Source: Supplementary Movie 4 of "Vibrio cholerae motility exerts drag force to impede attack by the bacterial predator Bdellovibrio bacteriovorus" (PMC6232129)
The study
The authors expose V. cholerae, a curved (vibroid) bacterium, to B. bacteriovorus, a small predator that attaches to other bacteria, enters their periplasm and kills them. They test which properties of the prey change how predation proceeds, using genetic screens, flow cytometry and microscopy.

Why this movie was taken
It is the uninfected control, for comparison with movies of V. cholerae mixed with the predator. Only V. cholerae is present; no B. bacteriovorus was added. The text describes this imaging as phase contrast with a 90x objective. There is no fluorescent marker; cells appear dark on a grey background. It is a single panel, a zoomed-in view, played at 0.25x real speed, so many successive frames are repeats. No clock or scale bar is visible in the first and last frames. The exact strain, medium and camera frame rate are not stated for this movie.

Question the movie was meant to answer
How do V. cholerae cells look and behave over a short time when no predator is present?

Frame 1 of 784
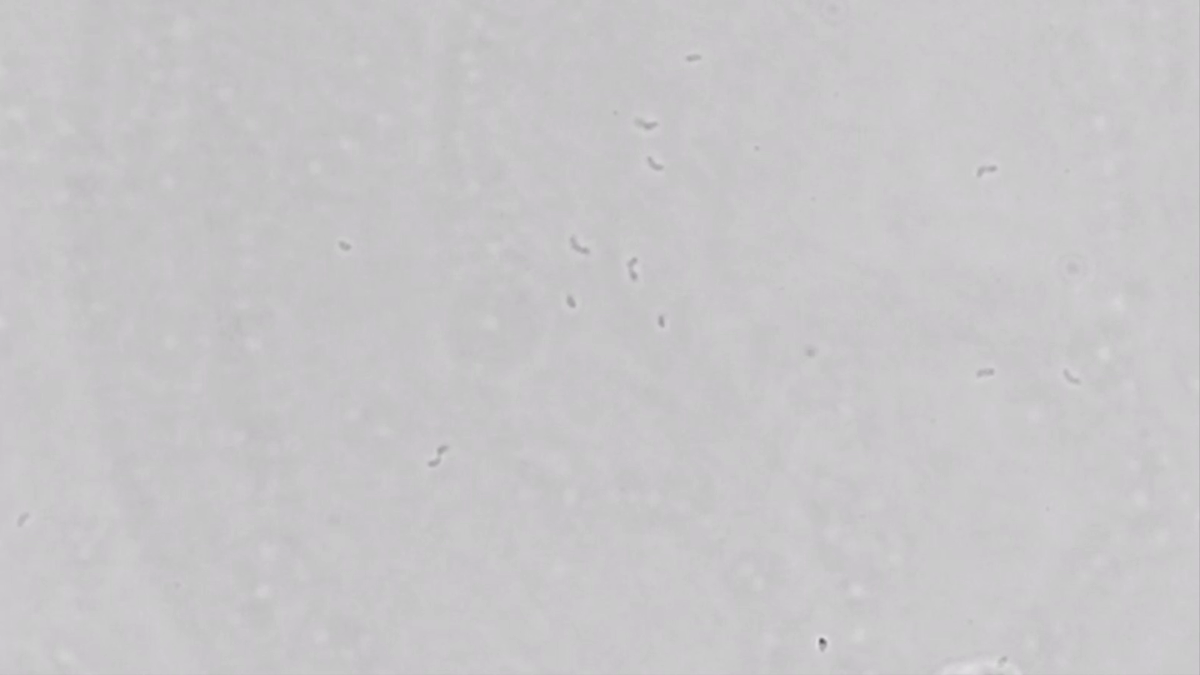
These are Vibrio cholerae cells alone, so whatever they do here is their own behaviour, the baseline against which the effects of Bdellovibrio are judged. Each cell is a Gram-negative rod whose peptidoglycan wall lies in the periplasm, between the inner and outer membranes. In other work, the curve comes from CrvA, a periplasmic filament along the inner face of the bend that biases wall growth toward the outer face. V. cholerae normally swims with one sheathed polar flagellum driven by sodium ions, too thin to see here. A predator would enter that same periplasm, and the prey would typically round up into a bdelloplast as its contents were consumed.

In this frame the population is sparse, about a dozen cells, mostly separate. Many keep the comma shape, and their dark phase contrast fits intact, dense cytoplasm. The longer S-shaped or bent forms with a narrow or faint middle are probably cells near division, or daughters still joined at their poles. The short, stubby ones could be newborn cells or rods tilted out of the focal plane, so they need not be rounded prey. One still frame cannot show which cells swim and which are attached or drifting; the following frames test that.

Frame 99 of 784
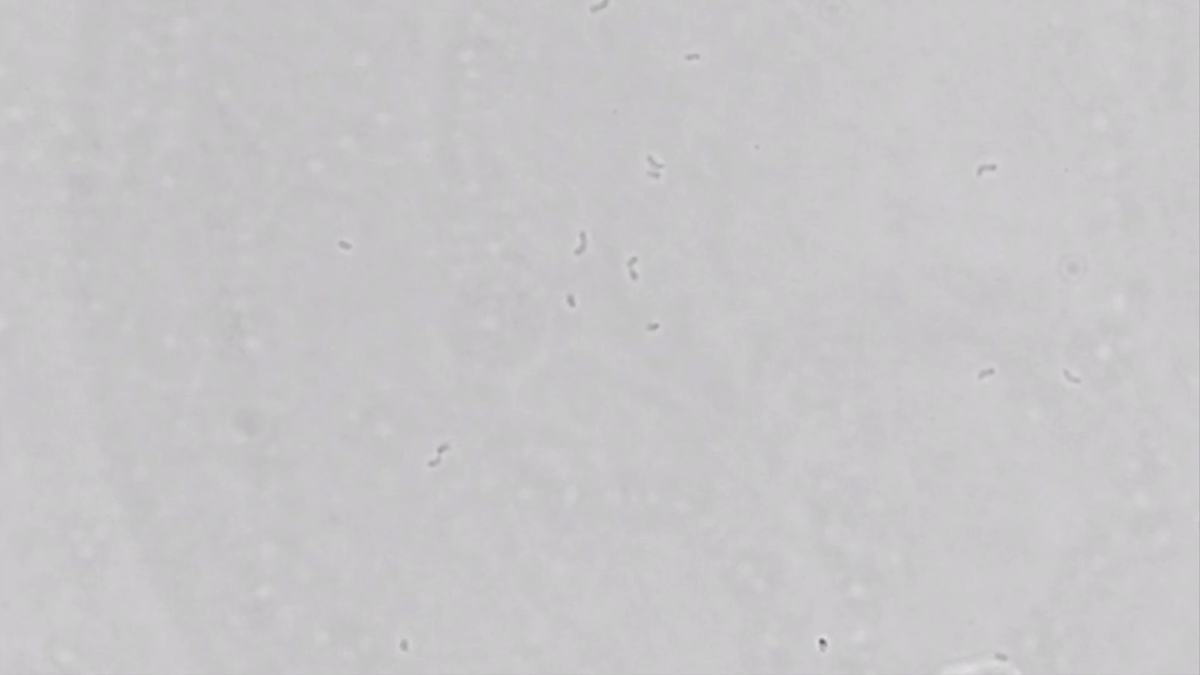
The population divides into cells held at the surface and cells swimming free. Most stay put, including the joined pair and several commas, probably attached to the glass. Two others are held but turning. A long curved cell sweeps clockwise through about two-thirds of a turn, pausing in one pose on the way, and a short neighbour makes more than one and a half clockwise turns around a fixed point. One-way rotation like this fits tethering at one point with flagellar torque turning the body; Brownian wobble would go back and forth.

Around them, one cell crosses steadily toward the group, then curves and comes up beside an attached comma cell. Another travels inward from the left, then bends upward and blurs as it leaves the focal plane. Bulk flow would not send neighbours along such different paths, so these cells are swimming. A curved cell near the top first pivots, then departs upward, so its hold on the surface was reversible. No cell rounds up and no joined pair separates; the resident commas keep their shape.

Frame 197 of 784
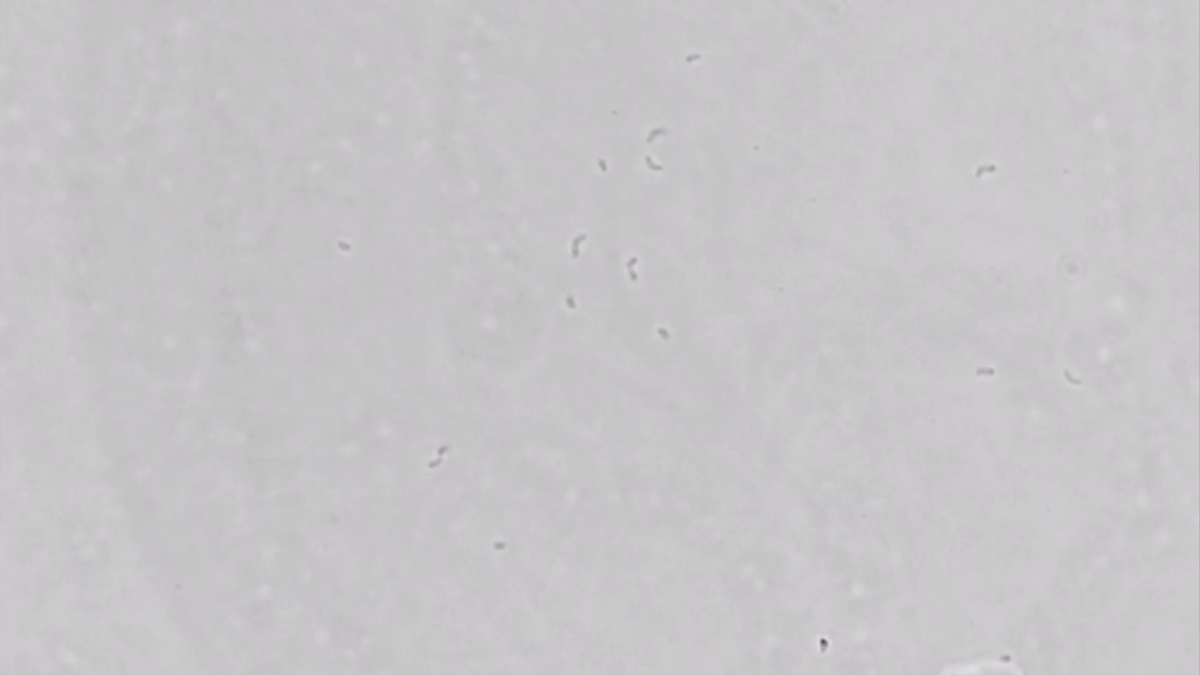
Three free swimmers move along the surface in clockwise arcs, as expected for cells propelled by a rotating polar flagellum. The swimmer that had reached the attached comma leaves it, arcs around the central group between the bent cell and the long tethered cell, then heads back upward, nearly closing a loop. A longer curved cell enters from the top, probably the one that detached and left there earlier, and bends toward the same comma; a third rises from below, then turns. Near a wall, the counter-rotating body and flagellum feel unequal drag, which probably produces these arcs; in other work, forward runs of V. cholerae along the bottom of a chamber curve to the right (PMC8478464), and MSHA pili shape such orbits (PMC4624765).

The blurred cell that came in from the left turns the other way. It circles anticlockwise, sharpens briefly, then blurs again and is lost, so it is probably moving in and out of the focal plane or being pulled backward by a reversed flagellum.

The short tethered cell makes over two and a half clockwise turns. The long one turns about half a turn, then nearly stalls in one pose. Close passes leave the attached cells in place, and no cell rounds up or fades.

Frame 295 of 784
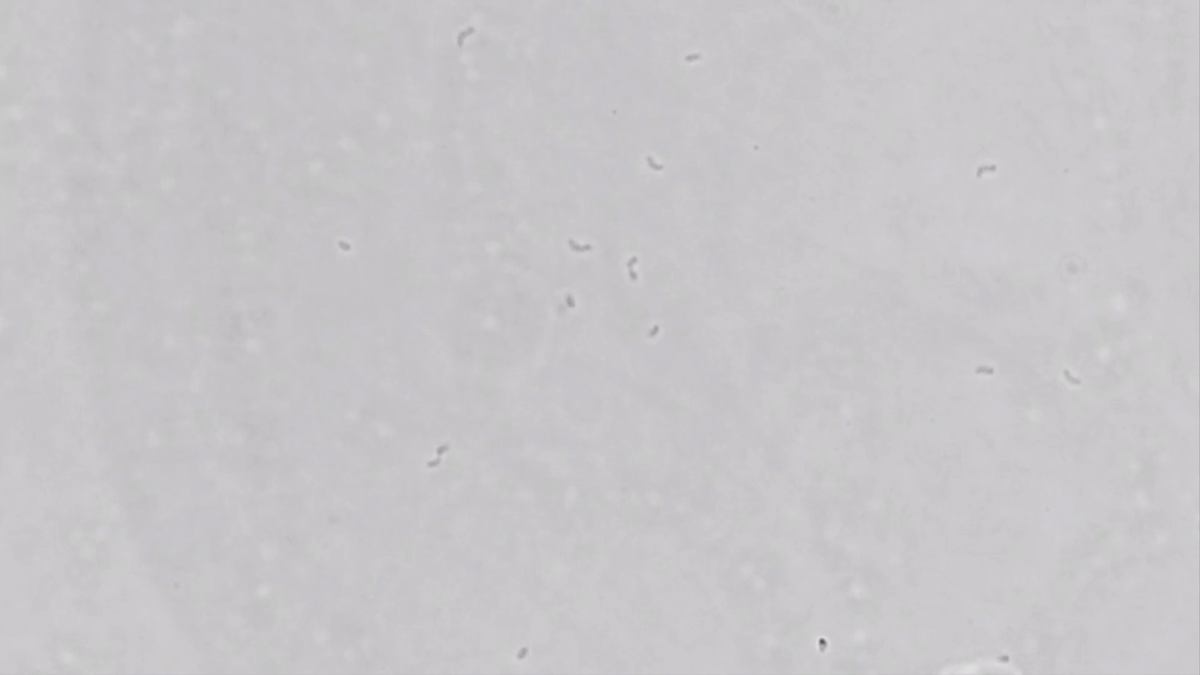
The short swimmer begins a second circuit of the central group, so its earlier near-closed loop looks like orbiting rather than a chance turn. It passes the attached comma, descends past the bent cell and finishes beside the short attached cell, fainter and so probably slightly out of focus. The longer swimmer clears the comma, crosses away, then hooks upward in a wider arc while slowing; pilus drag or a change in distance from the glass could explain that. The third drifts more slowly away from the joined pair. The two main swimmers turn clockwise, supporting wall-guided flagellar swimming.

The long tethered cell leaves its stall and turns again: its outer bend sweeps clockwise through almost three-quarters of a turn around a nearly fixed position. The short tethered cell makes over two more clockwise turns. Both advance in small steps with no sustained reversal, so flagellar torque is much likelier than Brownian wobble.

The short swimmer's close passes leave neighbours in place and unrounded, showing that healthy prey can briefly appear paired without predation. The joined pair remains joined.

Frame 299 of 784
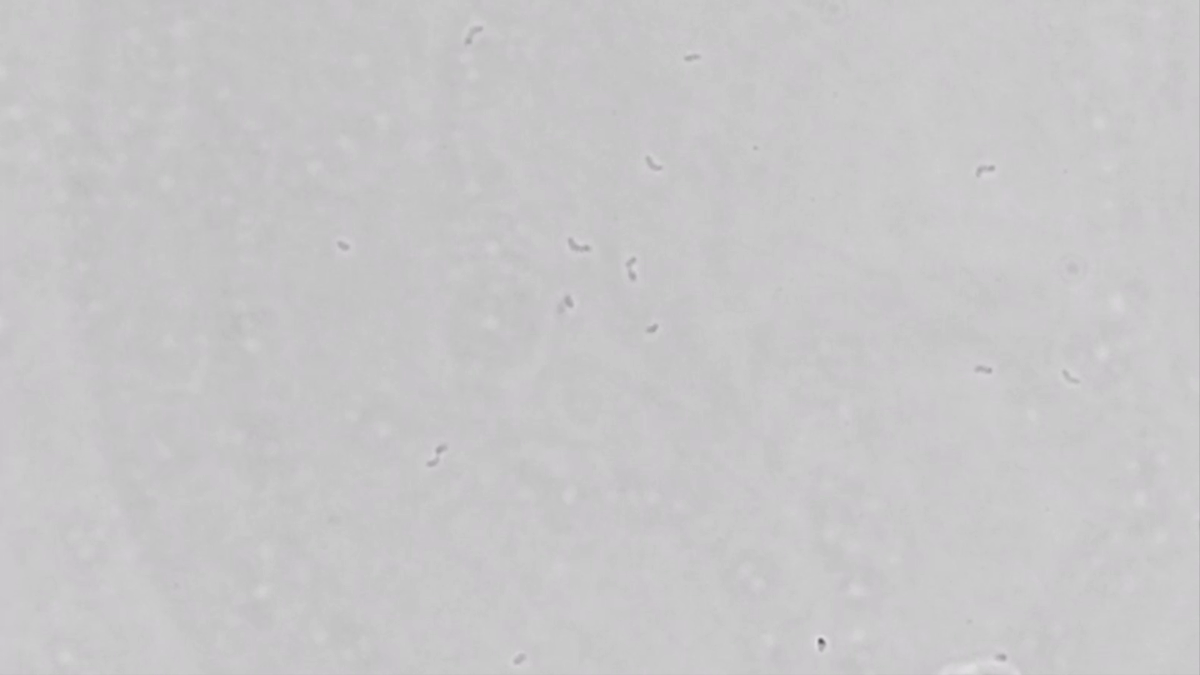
The cells continue their swimming and tethered turning, and this interval is too brief for more than small steps. The long curved cell near the top advances by less than half its length while keeping its bend, and the lowest free cell shifts slightly farther from the joined pair. So short a step cannot by itself separate swimming from diffusion or a slow current.

In the central group, a short cell tilts clockwise about an almost fixed position, a small part of the one-way rotation it has kept up so far, so flagellar torque remains the likely cause. The faint body beside another short cell stays next to it. If it is the short swimmer, it has at least slowed, perhaps through brief surface drag; it could also be a cell held out of focus. Neither partner rounds up, so this proximity still gives no sign of damage.

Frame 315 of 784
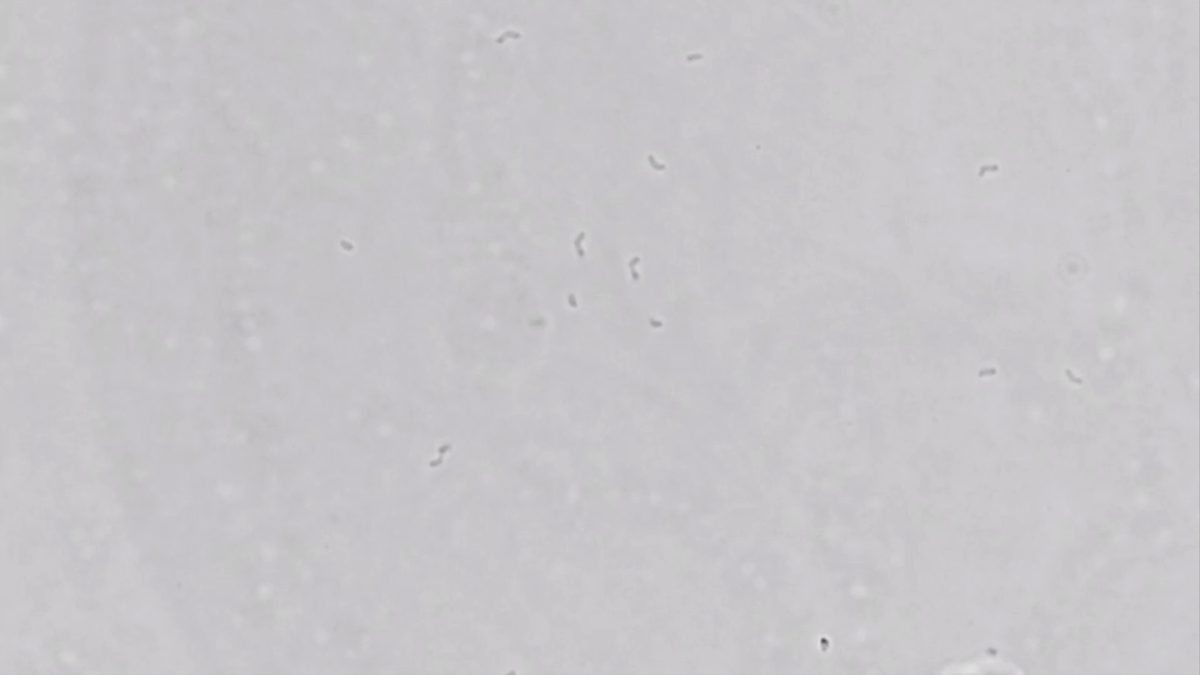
The faint body beside the short attached cell was a swimmer, as suspected: it now peels away from the central group and blurs again. Its path continues the clockwise circuit, and the blur suggests it is lifting away from the glass or changing tilt. The neighbour it leaves behind stays in place with its shape intact, so the contact was transient, with no sign of damage.

A compact cell held until now beside debris at the lower edge of the field also comes loose and slides slowly leftward, another sign that surface hold is reversible. It is much slower than the swimmers, so it may be drifting or only weakly propelled.

The long tethered cell turns smoothly clockwise, its outer bend sweeping from below toward the left by roughly a sixth of a turn. A short cell nearby also turns clockwise, which again favours flagellar torque, although a separate attached cell off to the side tilts slightly the other way, as Brownian wobble on a loose hold could do.

The long curved swimmer near the top advances about one body length while veering clockwise. Its outline shifts between wavy and arched, probably because a curved body rolls against its rotating flagellum.

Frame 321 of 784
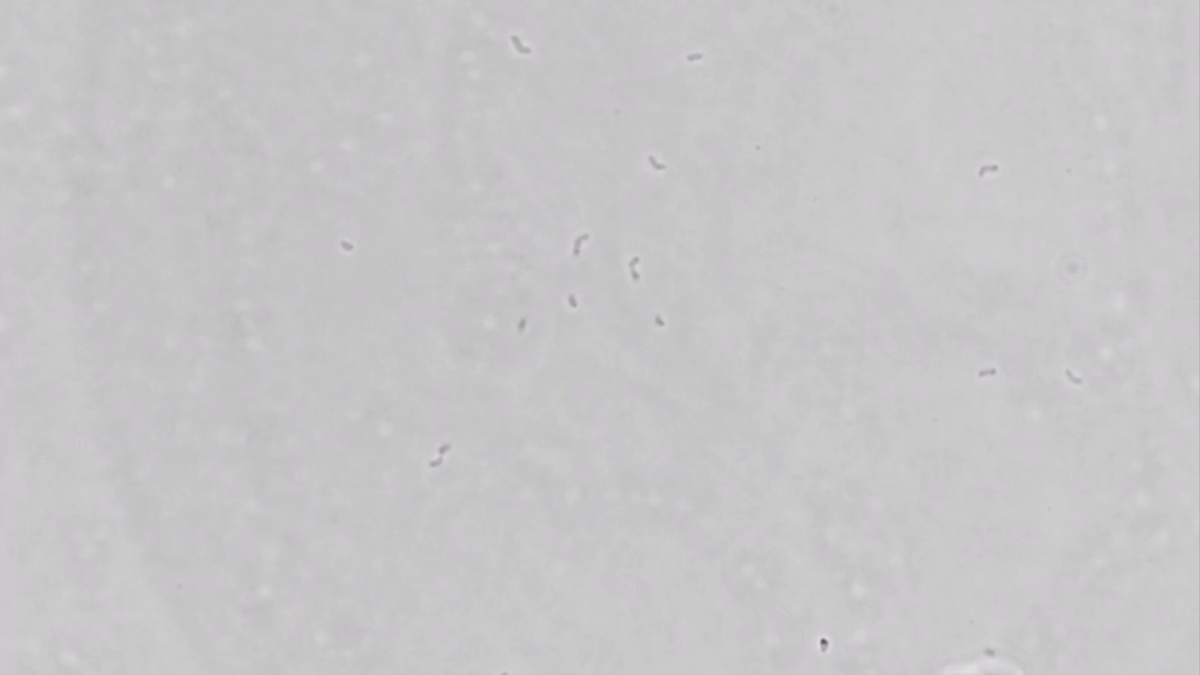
The short swimmer seems to settle back toward the glass instead of leaving it. It takes one more small step away from its attached neighbour, sharpens into a compact dark body lying nearly crosswise to its earlier orientation, then barely advances. That corrects my earlier suggestion that it was lifting away. MSHA pili catching the glass could stall it, as in other work, but a flagellar reversal with reorientation could look the same, and so short a pause does not show attachment.

The long curved swimmer near the top moves less than a body length toward the group. Its bend flips from the upper side to the lower, more than its modest change of heading would explain, so the curved body probably rolled about its long axis as the flagellum turned.

The long tethered cell and the short cell below the bent one both tilt farther clockwise, again favouring flagellar torque. The other attached cells and the joined pair are unchanged.

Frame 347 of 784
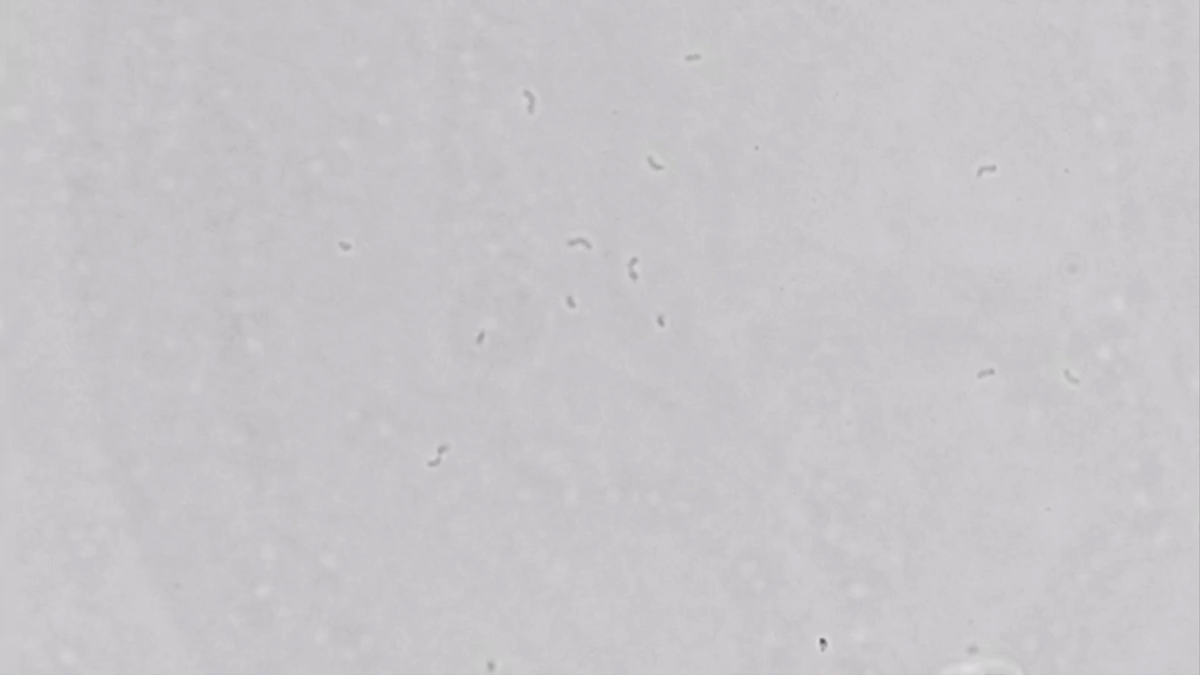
The short swimmer's pause proves temporary. It stays almost fixed for most of the interval as a compact, dark body, as a rod tilted partly upright would look, then lengthens into profile and moves off to the left by roughly two body lengths. That fits a brief catch by one pole, perhaps through MSHA pili, followed by release; a flagellar reversal or a change in swimming direction out of the focal plane could look similar. In other work, landing cells pause or tether on MSHA pili and then resume running (PMC8282333). Its shortening was therefore probably orientation, not rounding of the cell.

The long curved swimmer covers about two body lengths toward the central group, veering clockwise. Its bend changes sides, passing through a wavy outline, which supports the earlier inference that its body rolls as it swims.

The long tethered cell turns clockwise by about a fifth of a turn without reversing. The short cell below the bent one has slowed sharply: it gains less than a tenth of a turn, with small backward rocks, where it earlier turned several times faster. Its motor torque has probably dropped or its tether tightened, leaving wobble more visible. The other attached cells and the joined pair keep their places and shapes.

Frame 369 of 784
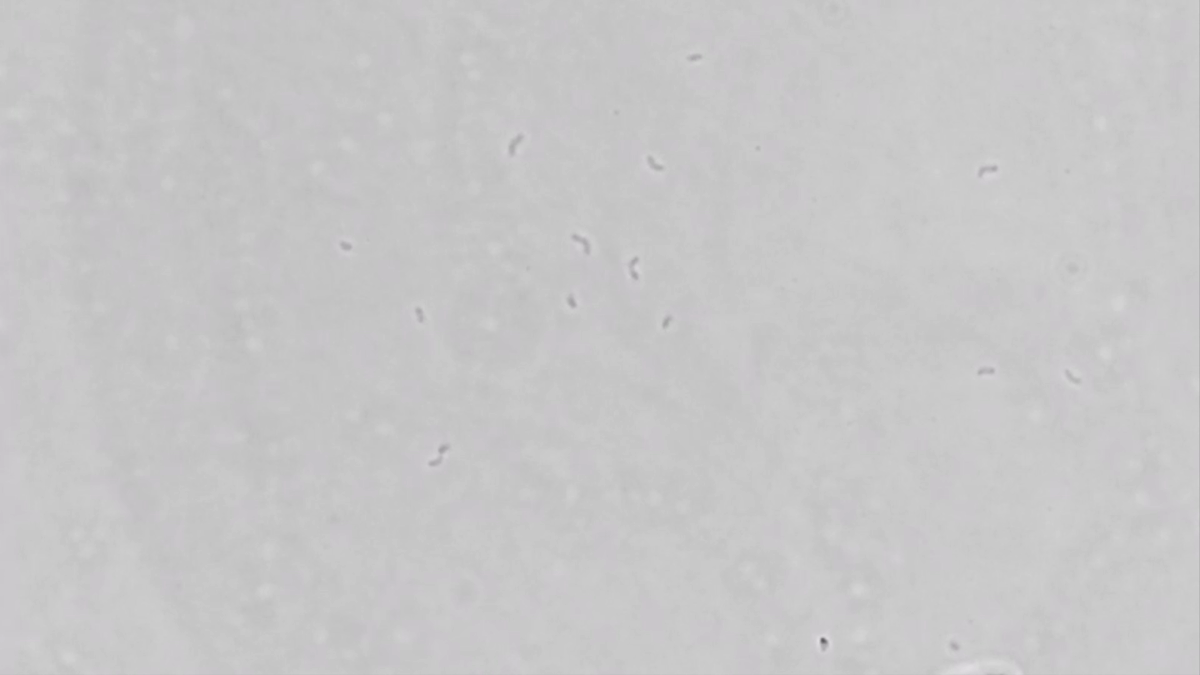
The short swimmer is clearly free again, making its earlier stop a brief pause rather than lasting attachment. It travels about four of its own body lengths, first away from the central group and then upward in a clockwise curve. Its outline shortens, tilts one way and then the other, too changeable for a shape change, so the body probably rolls or wobbles as the flagellum turns. The longer swimmer covers slightly under two body lengths, also veering clockwise, while its bend changes sides. Far below, a short cell runs almost straight past the joined pair and spreads into a faint ring, probably lifting off the glass, where wall steering is weak.

The long tethered cell turns roughly a tenth of a turn clockwise and slows in the same pose in which it stalled two turns earlier. A stall that returns at one orientation points to the body meeting the glass or the limit of its tether, more than to a weaker motor. The short cell below the bent one swings its upper end clockwise, mostly late, while its lower end stays nearly fixed, suggesting a hold near one pole. The joined pair and attached commas keep their shapes.

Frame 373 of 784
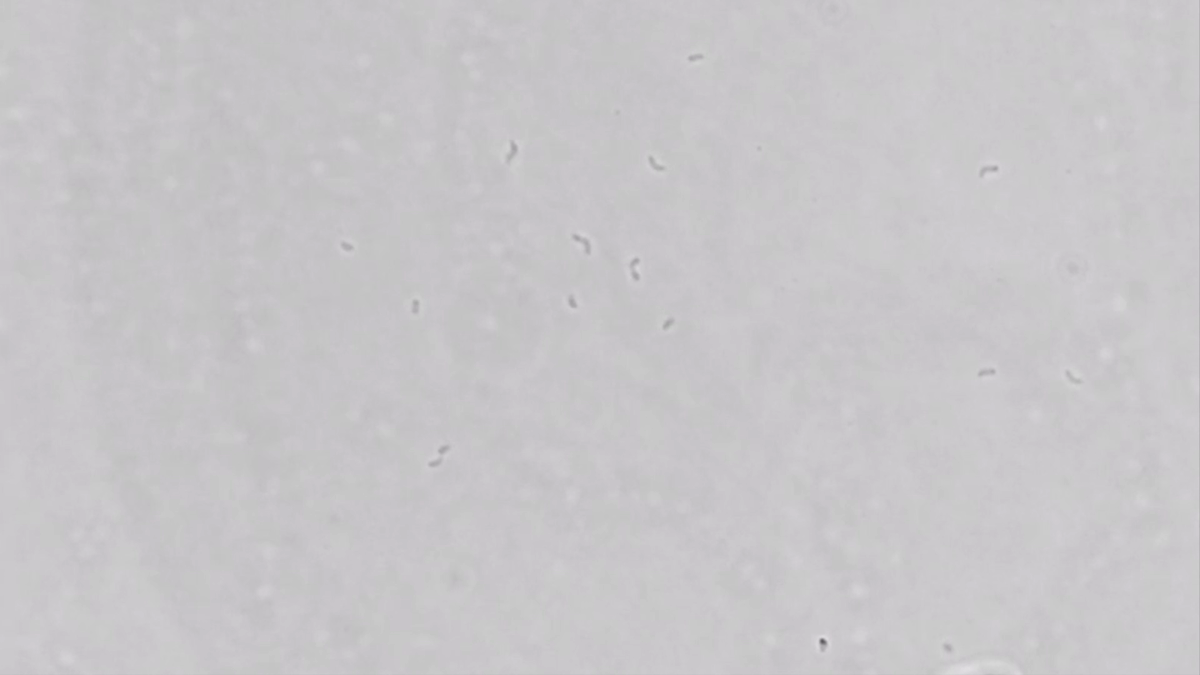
The free cells keep swimming through this brief interval, each taking a step shorter than its own body. The short swimmer continues the path it resumed after its pause, moving up and slightly left by about half a length. Its body axis swings clockwise from tilted to nearly upright, keeping pace with its curving track, as expected if wall drag on the rotating body and flagellum is still steering it.

The longer swimmer advances less, heading down toward the group, and its bend shifts from its left side to its right. A rigid comma probably looks this way when it rolls about its long axis, since a real change in wall curvature would require growth and could not happen this fast.

The short cell below the bent one tilts a little farther clockwise, while the long tethered cell hardly turns, so its slowing continues, though the step is too short to call it a stall. The joined pair and attached commas are unchanged.

